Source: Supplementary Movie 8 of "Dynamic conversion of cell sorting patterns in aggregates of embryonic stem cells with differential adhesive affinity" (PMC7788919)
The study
The authors mix mouse embryonic stem (ES) cells that differ in E-cadherin, the main cell-cell adhesion molecule of the early mouse embryo, let them aggregate in suspension, and study how the two cell types arrange themselves.

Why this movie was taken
It follows a mixed aggregate in the later part of culture. Wild-type ES cells carrying GFP (green; the text describes a GFP-histone H2B transgene under the beta-actin promoter) were mixed 1:1 with unlabelled E-cadherin null (Ecad-/-) ES cells and cultured for 24 h before filming. Single panel: GFP over a greyscale transmitted-light image (DIC or bright field). The null cells have no label of their own and are seen only in greyscale. The printed clock (h:min) runs from 24:00 to 50:00, about 20 min per frame over 79 frames. Scale bar 100 µm. A companion movie shows a control mixture of GFP-labelled and unlabelled wild-type cells.

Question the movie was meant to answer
Where are the wild-type and E-cadherin null cells within the aggregate, and does their arrangement change or stay the same during the recording?

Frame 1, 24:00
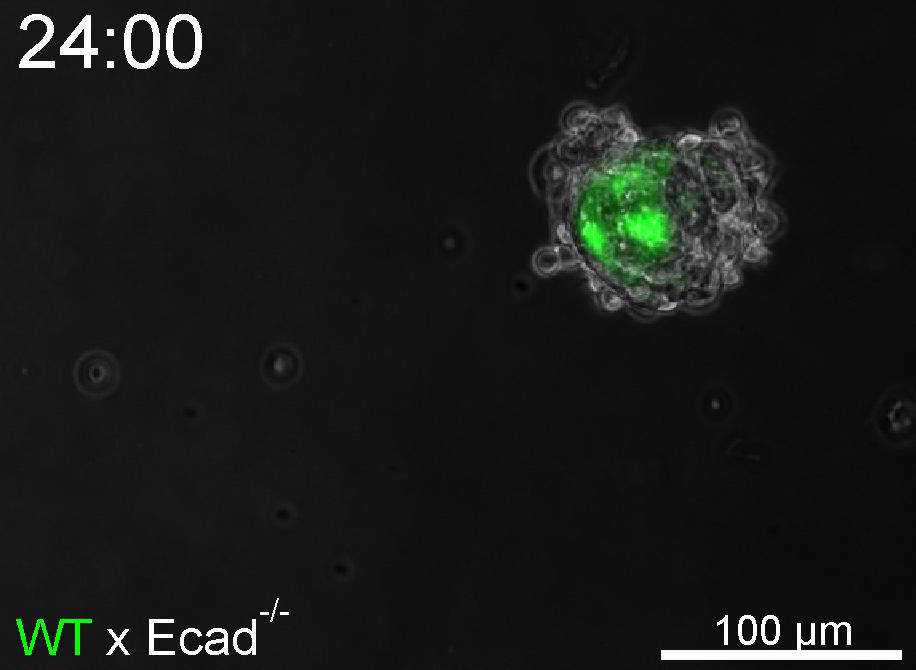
This aggregate already looks sorted at 24 h: the GFP-labelled wild-type cells form one coherent, off-centre domain, while unlabelled cells, presumably mostly E-cadherin null, lie around it and make up most of the opposite side. E-cadherin on neighbouring ES cells binds in trans and couples through catenins to cortical actin, so wild-type contacts can spread and hold. Null cells cannot form these bonds with each other or with wild-type cells, though other adhesion molecules probably keep them attached weakly; in other work E-cadherin null ES cells carried about six times more N-cadherin than wild-type, yet aggregated slowest (PMC3925315). There, after two days, wild-type cells lay at the core and null cells enveloped them.

The surface supports this reading: rounded, individually distinct cells protrude from the rim with little contact spreading, whereas the wild-type mass is compact and smoothly bounded on its outer side. That side carries only a thin unlabelled covering, so the arrangement is lopsided rather than a centred core and shell. GFP fills both nucleus and cytoplasm in the study's confocal stacks, so uneven GFP here probably reflects variable expression and cells overlapping in depth, and weakly expressing wild-type cells could hide among the unlabelled ones.

The recording now tests whether this arrangement is stable, or whether the null cells remix, enclose the wild-type domain further, or detach.

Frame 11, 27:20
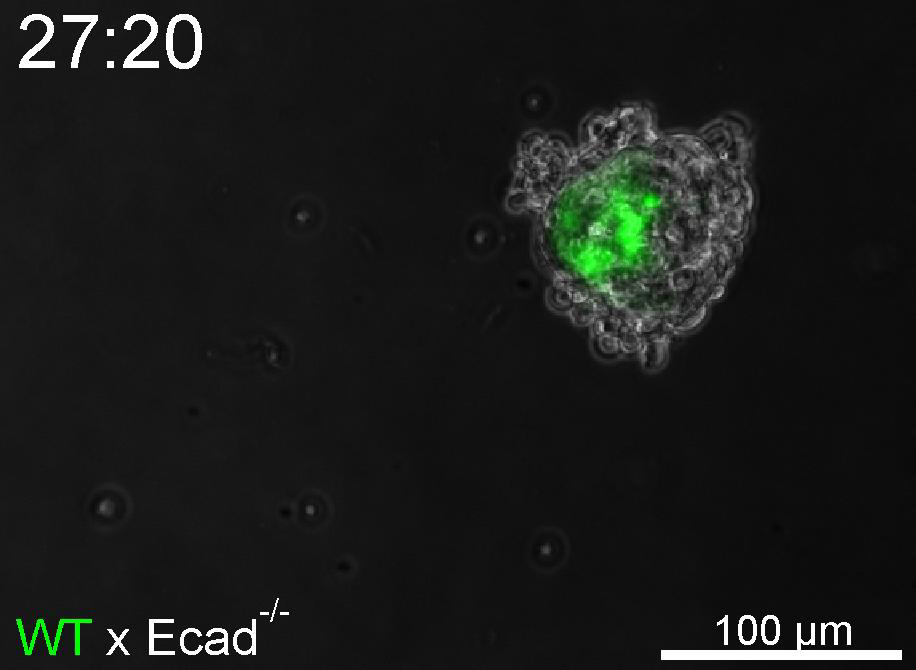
The wild-type domain holds together over these 3 h 20 min while the unlabelled, presumably mostly null, cells around it keep rearranging. The GFP cells stay in one compact, off-centre mass, with no clear dispersal into the unlabelled side, as expected if E-cadherin contacts keep favouring wild-type neighbours. Bright patches shift within the mass, but the aggregate also rocks back and forth by up to about 20°, which changes which cells overlap in depth, so cell movement inside the domain is possible but not shown.

The rim is far more labile. Rounded cells gather into loose clumps that bulge out beside the wild-type domain, flatten back and re-form within tens of minutes, and by 27:20 several knobs project around the edge. Weak residual adhesion would let cortical tension keep these cells round and allow them to swap neighbours easily while remaining attached. The boundary is therefore maintained beside an actively moving surface, and the wild-type domain has become neither more central nor clearly more enclosed.

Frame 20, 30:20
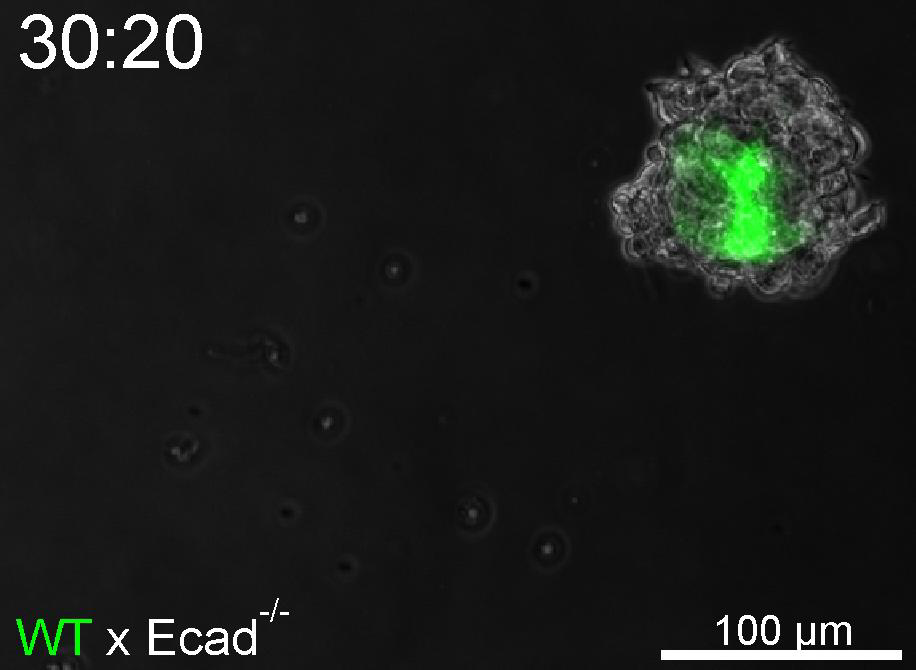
The wild-type cells stay together as one cohesive domain while the aggregate turns almost as a unit. Between 30:00 and 30:20 the brightest GFP band and a clump of rim cells swing in the same direction, which is easier to explain by whole-aggregate rotation than by coordinated migration. The earlier jump, between 27:20 and 28:00, is probably also a roll, of about 90° in the opposite sense.

From this angle unlabelled cells flank the wild-type domain more evenly, but it still lies close to one edge under a thin covering. New enclosure therefore cannot be separated from a changed view. The stronger GFP could likewise come from cells overlapping in depth or a focus change.

The rim, presumably mostly null cells, keeps remodelling: one loose clump encloses a gap for over an hour, and the outline ends more ragged. Weak contacts apparently hold these cells on without smoothing the surface, and no GFP cells clearly disperse among them.

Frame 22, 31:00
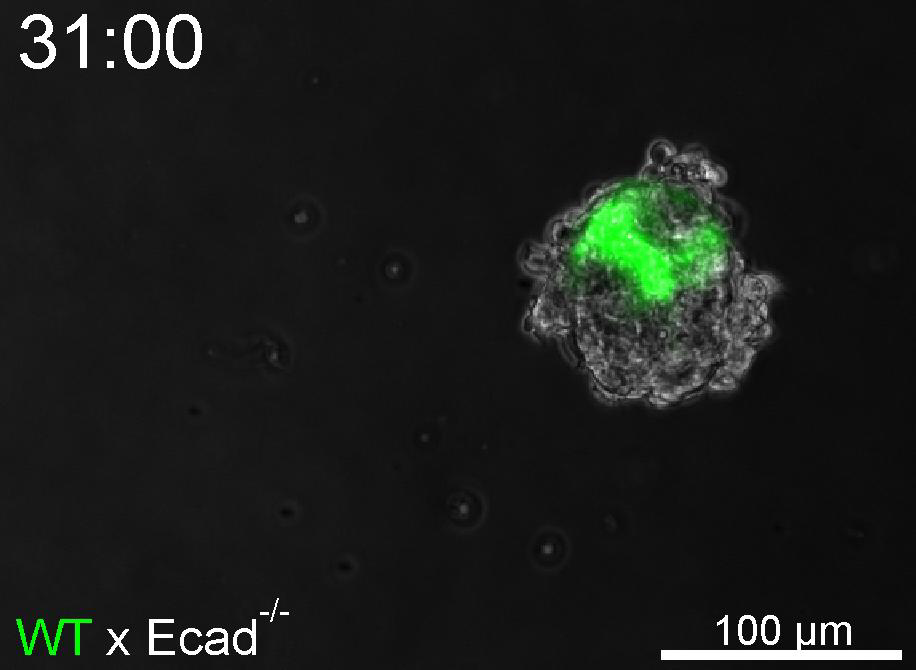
The aggregate keeps its internal arrangement while drifting and turning through well over 90° in 40 min. The bright GFP band, the dimmer GFP region on its outer side and a loose clump of unlabelled rim cells all sweep round in the same sense and keep their relative order, so cell rearrangement need not explain the swing. In suspension, fluid motion or weak contact with the dish probably moves the whole body. That the clump stays on through this turn suggests null contacts are weak yet sufficient.

The wild-type domain again lies clearly to one side under a thin covering, so the more even flanking at 30:20 was probably a matter of viewing angle rather than progressive enclosure.

The unlabelled side is not uniformly loose: a compact, smoothly bounded part now shows between ragged side clumps. Null cells may pack there through other adhesion molecules, or weakly expressing wild-type cells may contribute; focus could sharpen this edge too.

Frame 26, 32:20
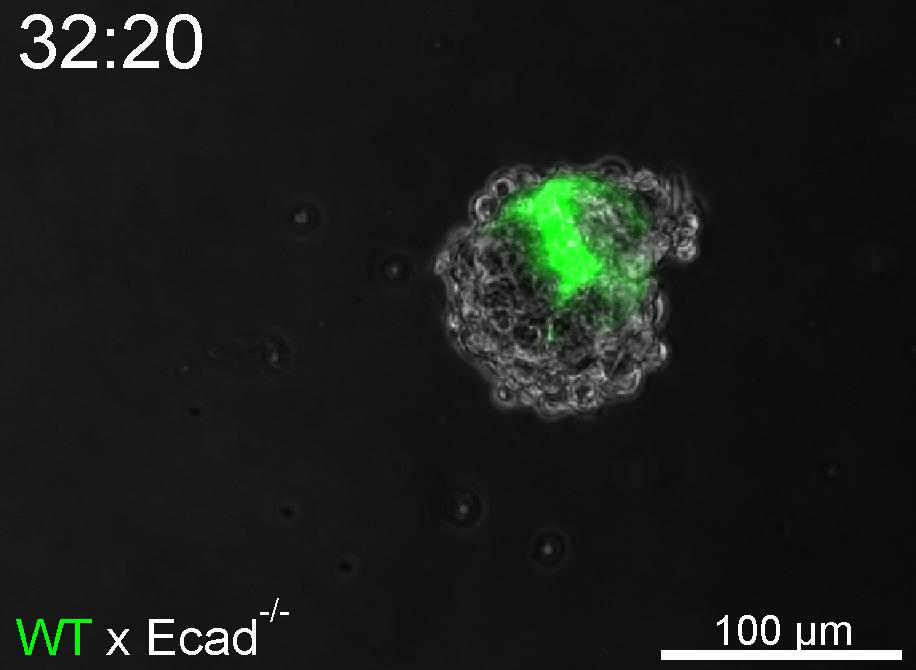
The wild-type domain stays coherent and off-centre while the aggregate drifts and turns more slowly. The bright GFP band and the loose clump beside it rotate in the same sense, so little internal movement is needed. A GFP-poor pocket between the band and the outer edge travels with them; it may hold weakly expressing wild-type cells or enclosed null cells.

The unlabelled cells remodel more. The side clumps flatten into the body, leaving a more even rim of rounded cells, while the clump beside the wild-type domain stays attached across a notch. Weak, readily exchanged contacts would allow this. Distinct rounded cells now show over the unlabelled part that looked compact and smooth at 31:00; they may lie on top of a compact layer, or the focus may have changed.

Faint GFP spots on the unlabelled side, drawn out as a thin streak at 32:20, may be a stray wild-type cell seen edge-on or out of focus, or GFP-bearing debris. They are not evidence of general remixing.

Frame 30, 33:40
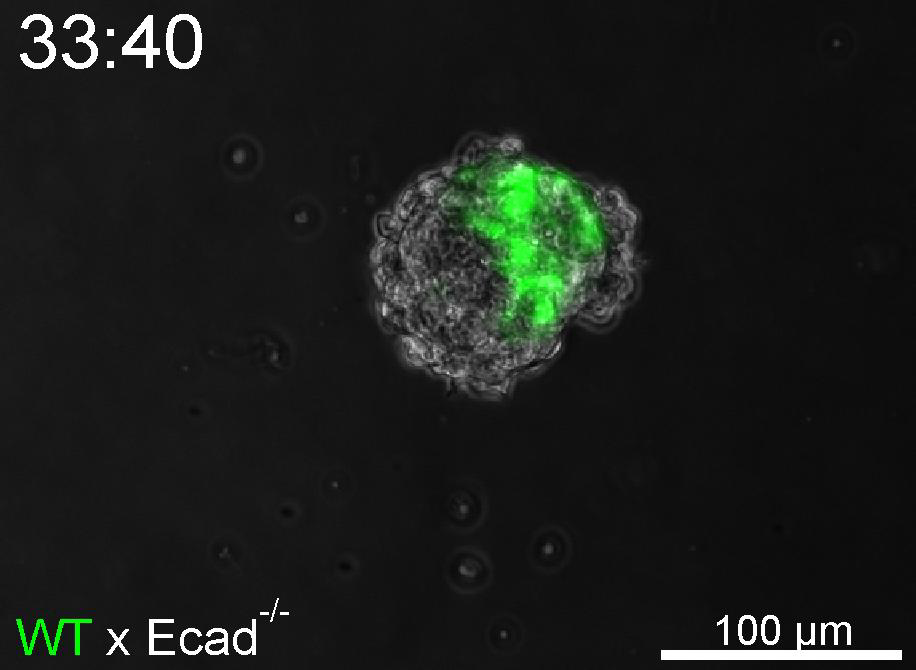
The wild-type cells remain one coherent, off-centre domain, although their bright band now resolves into several patches reaching farther along the aggregate. Much of this change comes in one 20-min step, between 33:00 and 33:20, when the body turns by about 20° and the interior texture also shifts. A roll with some tilt or focus change therefore explains it better than wild-type cells spreading. GFP now lies on both sides of the GFP-poor pocket, consistent with dim wild-type cells or enclosed null cells.

The loose clump beside this domain changes from a protruding knob to an arc around a gap, then a thicker crescent along the wild-type edge. Weak contacts probably let its cells shift while staying attached, adding cover locally without full enclosure.

Inside the ragged rim, a smooth contour now follows both the GFP and unlabelled parts of the body, so null cells may pack into a compact mass there, or GFP-dim wild-type cells may contribute. The GFP streak is no longer evident; only faint specks remain on that side.

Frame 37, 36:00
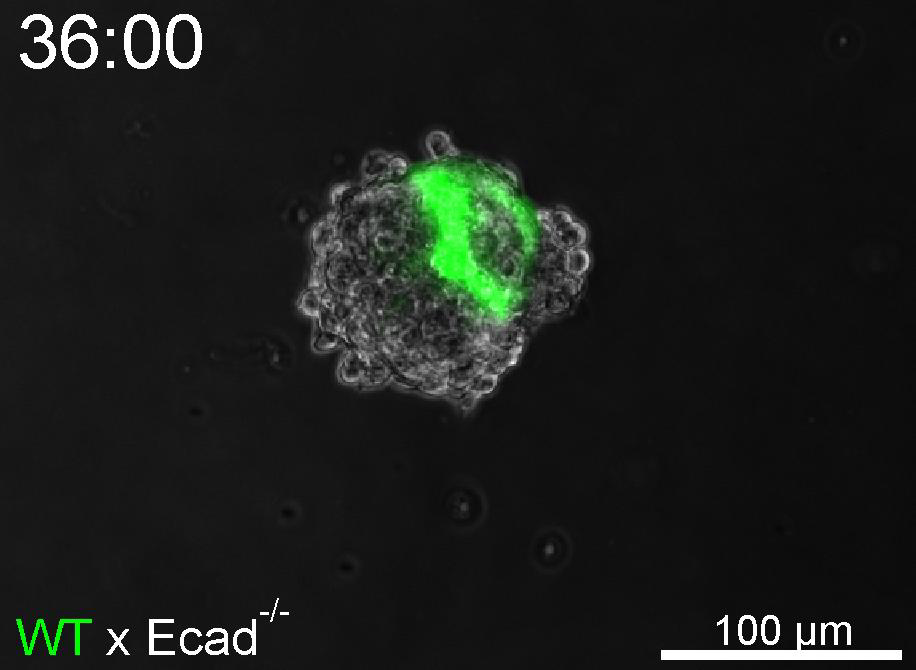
The wild-type cells remain one cohesive, off-centre domain, and their separate bright patches now read as a continuous band. The patches had already joined by 34:00, after which the band widened and narrowed between frames, so small tilts or focus shifts explain this better than steady compaction. With less turning in view than earlier, the domain's place along one edge is easier to trust. The GFP-poor pocket persists between the band and a thin outer GFP arc, and rounded outlines now show inside it. These may be enclosed null cells, GFP-dim wild-type cells or small cavities.

The unlabelled cells beside this domain do not hold the crescent seen at 33:40. It breaks into separate knobs by 34:20–34:40, then gathers again into a clump, so the added local cover was temporary. Rounded cells also stand out around much of the rim by 36:00, one projecting beside the wild-type edge. Weak contacts probably permit this exchange, with no clear GFP dispersal.

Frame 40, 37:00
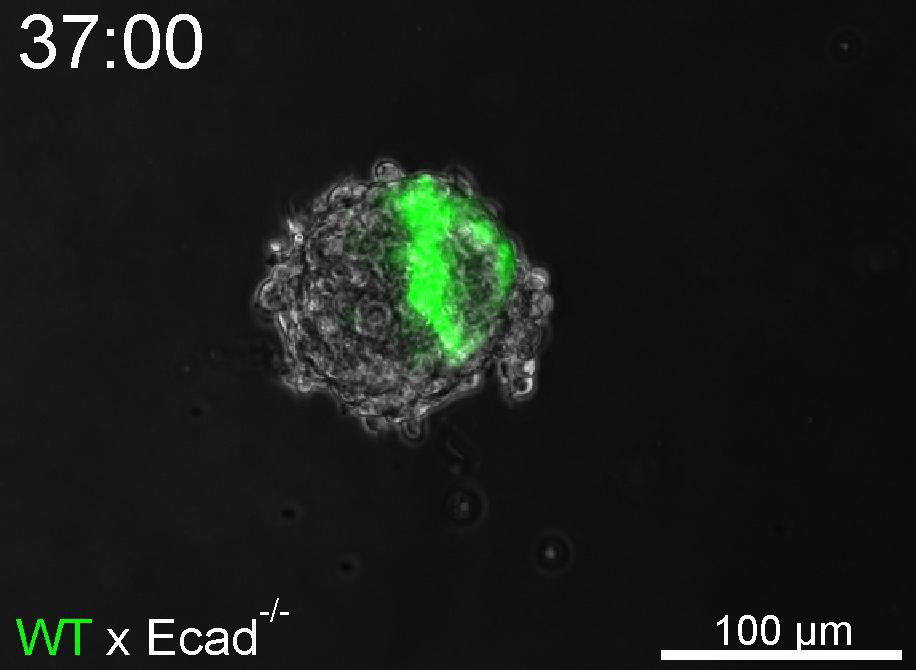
The wild-type cells keep their cohesive, off-centre domain while the surrounding loose cells, presumably mostly E-cadherin null, change how they sit on the surface. The GFP band stays continuous and swings slightly as the aggregate drifts; the neighbouring clump shifts in the same sense, so a modest turn explains most of the domain's change. The GFP-poor pocket and outer GFP arc persist, making a passing overlap of cells in depth a less likely cause, though who occupies the pocket is still unclear.

The clump beside the domain changes more than a turn would predict: by 37:00 its broad knob has thinned into a layer along the wild-type edge, with a short tail of cells hanging free. On the unlabelled side, beads of separate round cells at 36:20 give way to a more continuous rim by 36:40. Beneath them, the smooth contour again encloses GFP and unlabelled cells alike, suggesting that the labile layer covers a more compact mixed body, not the wild-type domain alone.

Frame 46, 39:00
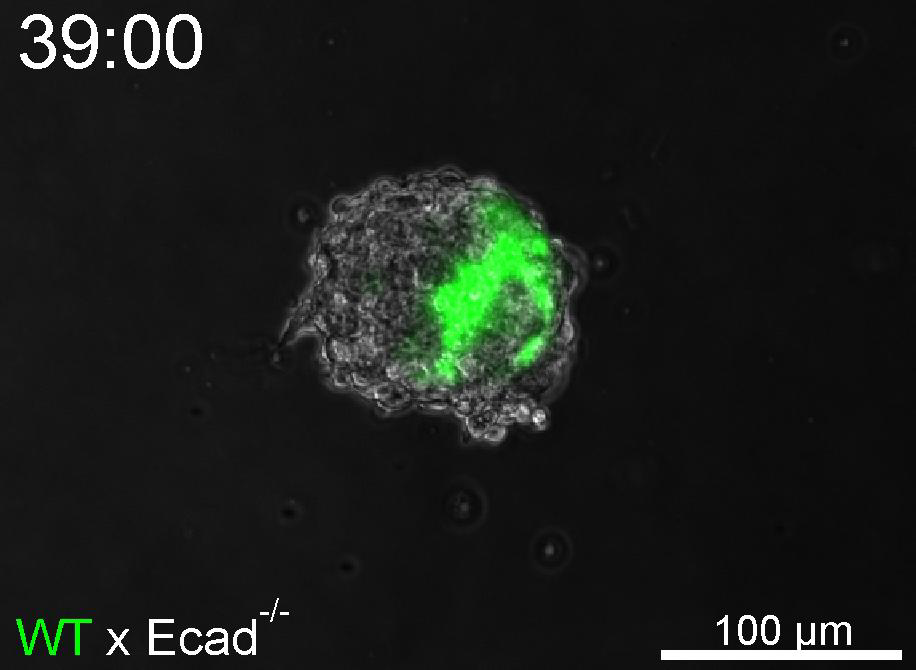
The wild-type cells remain one cohesive, off-centre domain, but its form changes while the aggregate turns. The GFP band leans over by some 40° and the outer arc slides the same way along the edge, mostly in two steps, at 37:40–38:00 and 38:20–39:00. In-plane rotation alone does not explain the rest: the band thickens toward the unlabelled side from 38:00, and its upper end joins the arc broadly, leaving the GFP-poor pocket framed on three sides. A tilt is the likelier cause, though slow rearrangement within the domain is possible. The pocket thus looks like part of the wild-type compartment, but its cells could still be GFP-dim or null.

The rim cells keep exchanging contacts. The hanging tail is absorbed by 37:20, and another clump gathers on the same flank by 38:40–39:00. A tapered group on the unlabelled side at 39:00 may be loosely held cells pulled outward. A faint GFP speck persists there, perhaps a stray or deep wild-type cell, without wider mixing.

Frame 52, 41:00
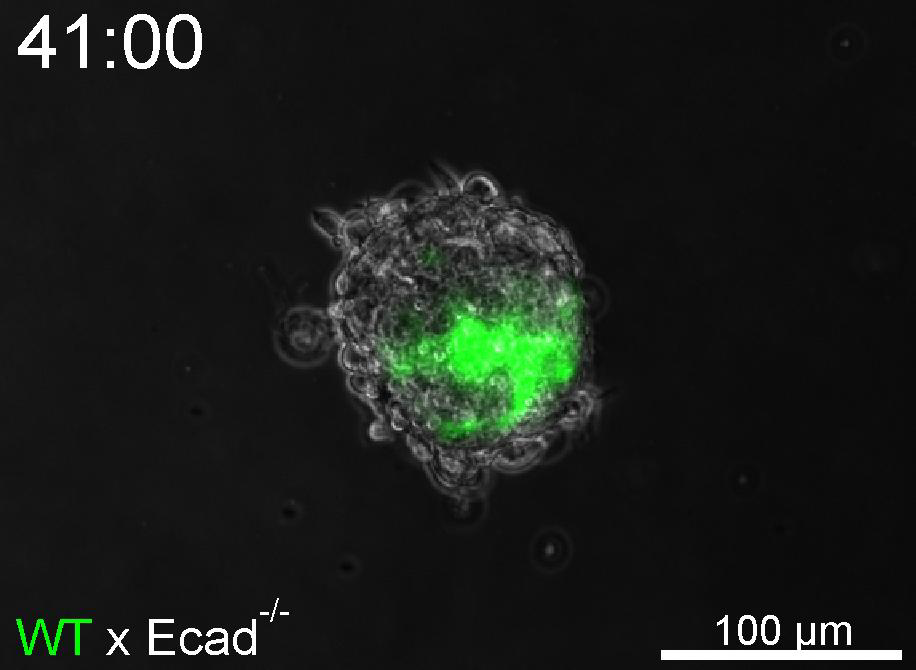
The wild-type cells keep their cohesive domain while the whole aggregate turns, slowly until about 40:20 and then faster, by several tens of degrees in all. The GFP band, outer arc, GFP-poor pocket and the faint speck on the unlabelled side all swing in the same sense and keep their order. Rigid rotation therefore explains most of the change, although the band's thickness still varies with tilt or focus. That the speck travels with the body makes it probably an isolated wild-type cell held within the unlabelled territory, so sorting appears incomplete but is not reversing.

The unlabelled rim cells, presumably mostly null, stay labile. The tapered group is gone by 39:20, and the clump beside the pocket flattens into separate round cells. By 40:40 a small clump hangs off the unlabelled side, and at 41:00 a rounded cell or clump there barely touches the body. It may be detaching, as weak adhesion would allow, but a contact out of focus could still hold it. Inside this layer, the smooth contour around both populations persists.

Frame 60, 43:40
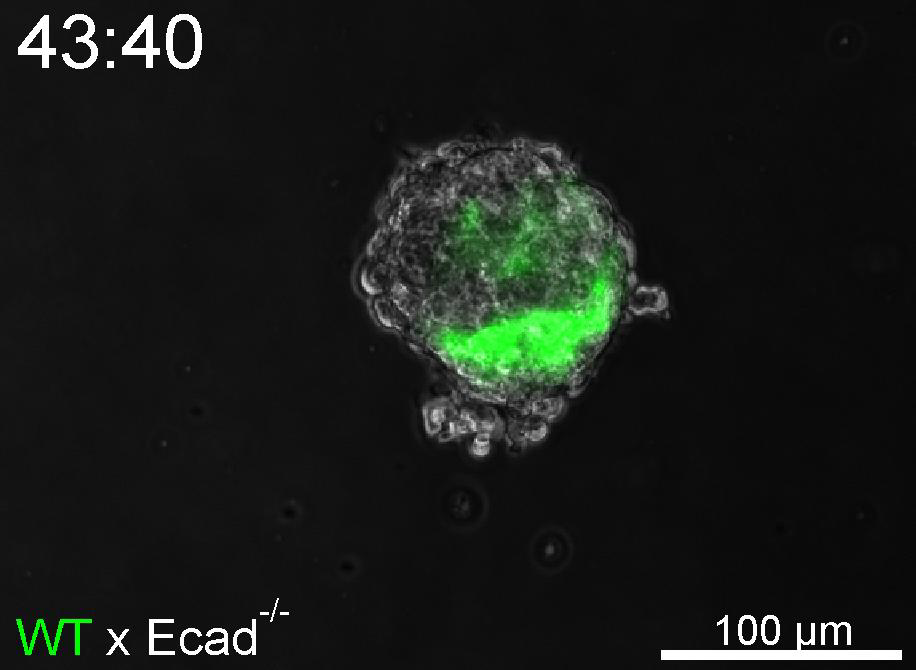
The wild-type cells still form one cohesive domain, but a roll of the aggregate now presents it as a crescent near one side. The band turns modestly by 42:00 and changes little until 42:40. Most of the new form then appears between 43:20 and 43:40, as outline and interior texture change too, too abruptly for cells to have migrated. The framed GFP-poor pocket is no longer recognisable, although a GFP-poor gap now separates the crescent from dimmer GFP, so the pocket's appearance depended partly on viewing angle.

The same roll exposes a broad field of dim, patchy GFP reaching from beside the crescent toward the unlabelled side, where only one speck was clear before. It joins the crescent around the gap, so it is probably the part of the wild-type domain that curves away in depth or lies out of focus, rather than scattered cells, though some dispersal cannot be excluded.

The cell or clump that barely touched the rim at 41:00 stands clear of it in view at 41:40 and meets the rim again by 42:00, so it either hung on out of focus or detached and was met again. Loose, presumably mostly null, cells keep a small knob on one flank from 42:00, and others hang as a clump below the wild-type crescent by 43:40, still weakly attached.

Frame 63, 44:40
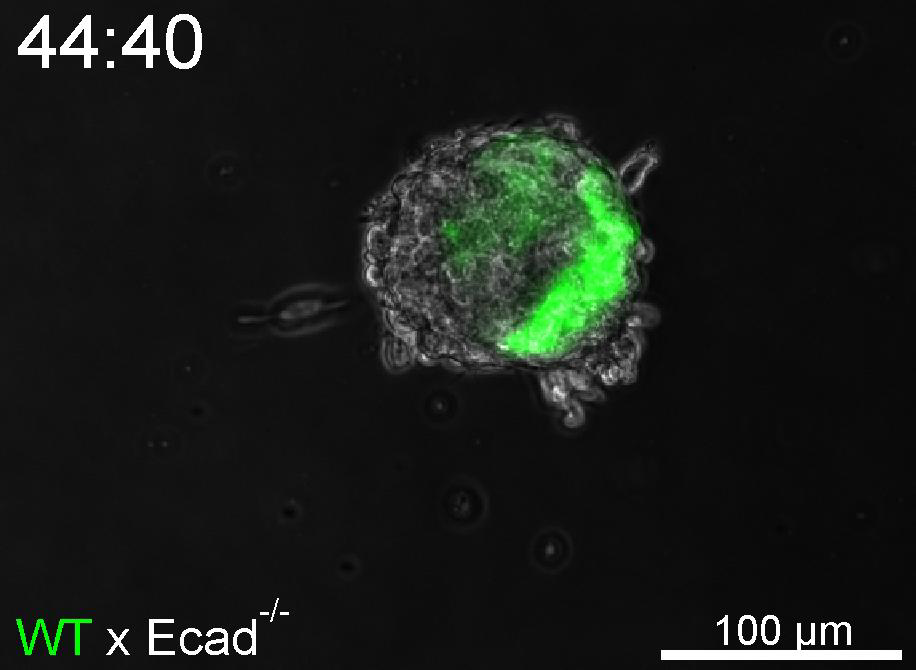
The wild-type cells keep one cohesive domain through a small tilt and then a turn. The GFP crescent becomes thicker and patchier at 44:00 but is compact again by 44:20, so that brief form was probably not dispersal. By 44:40 the crescent, its attached clump and the flanking knob have swung in the same sense, by roughly 20–30°. The dim GFP patches persist toward the unlabelled side and now reach the outer edge beyond the crescent. This supports wild-type cells, or out-of-focus parts of their domain, lying there rather than new mixing.

The clearest new event is at the unlabelled rim. An unlabelled, spindle-shaped cell with thin processes appears there at 44:20, seemingly touching the body, and a gap separates them by 44:40. The cell stays nearly in place while the aggregate drifts off, so it is probably anchored to the dish. A null cell may have peeled away through weak adhesion, but its origin and genotype are unproven.

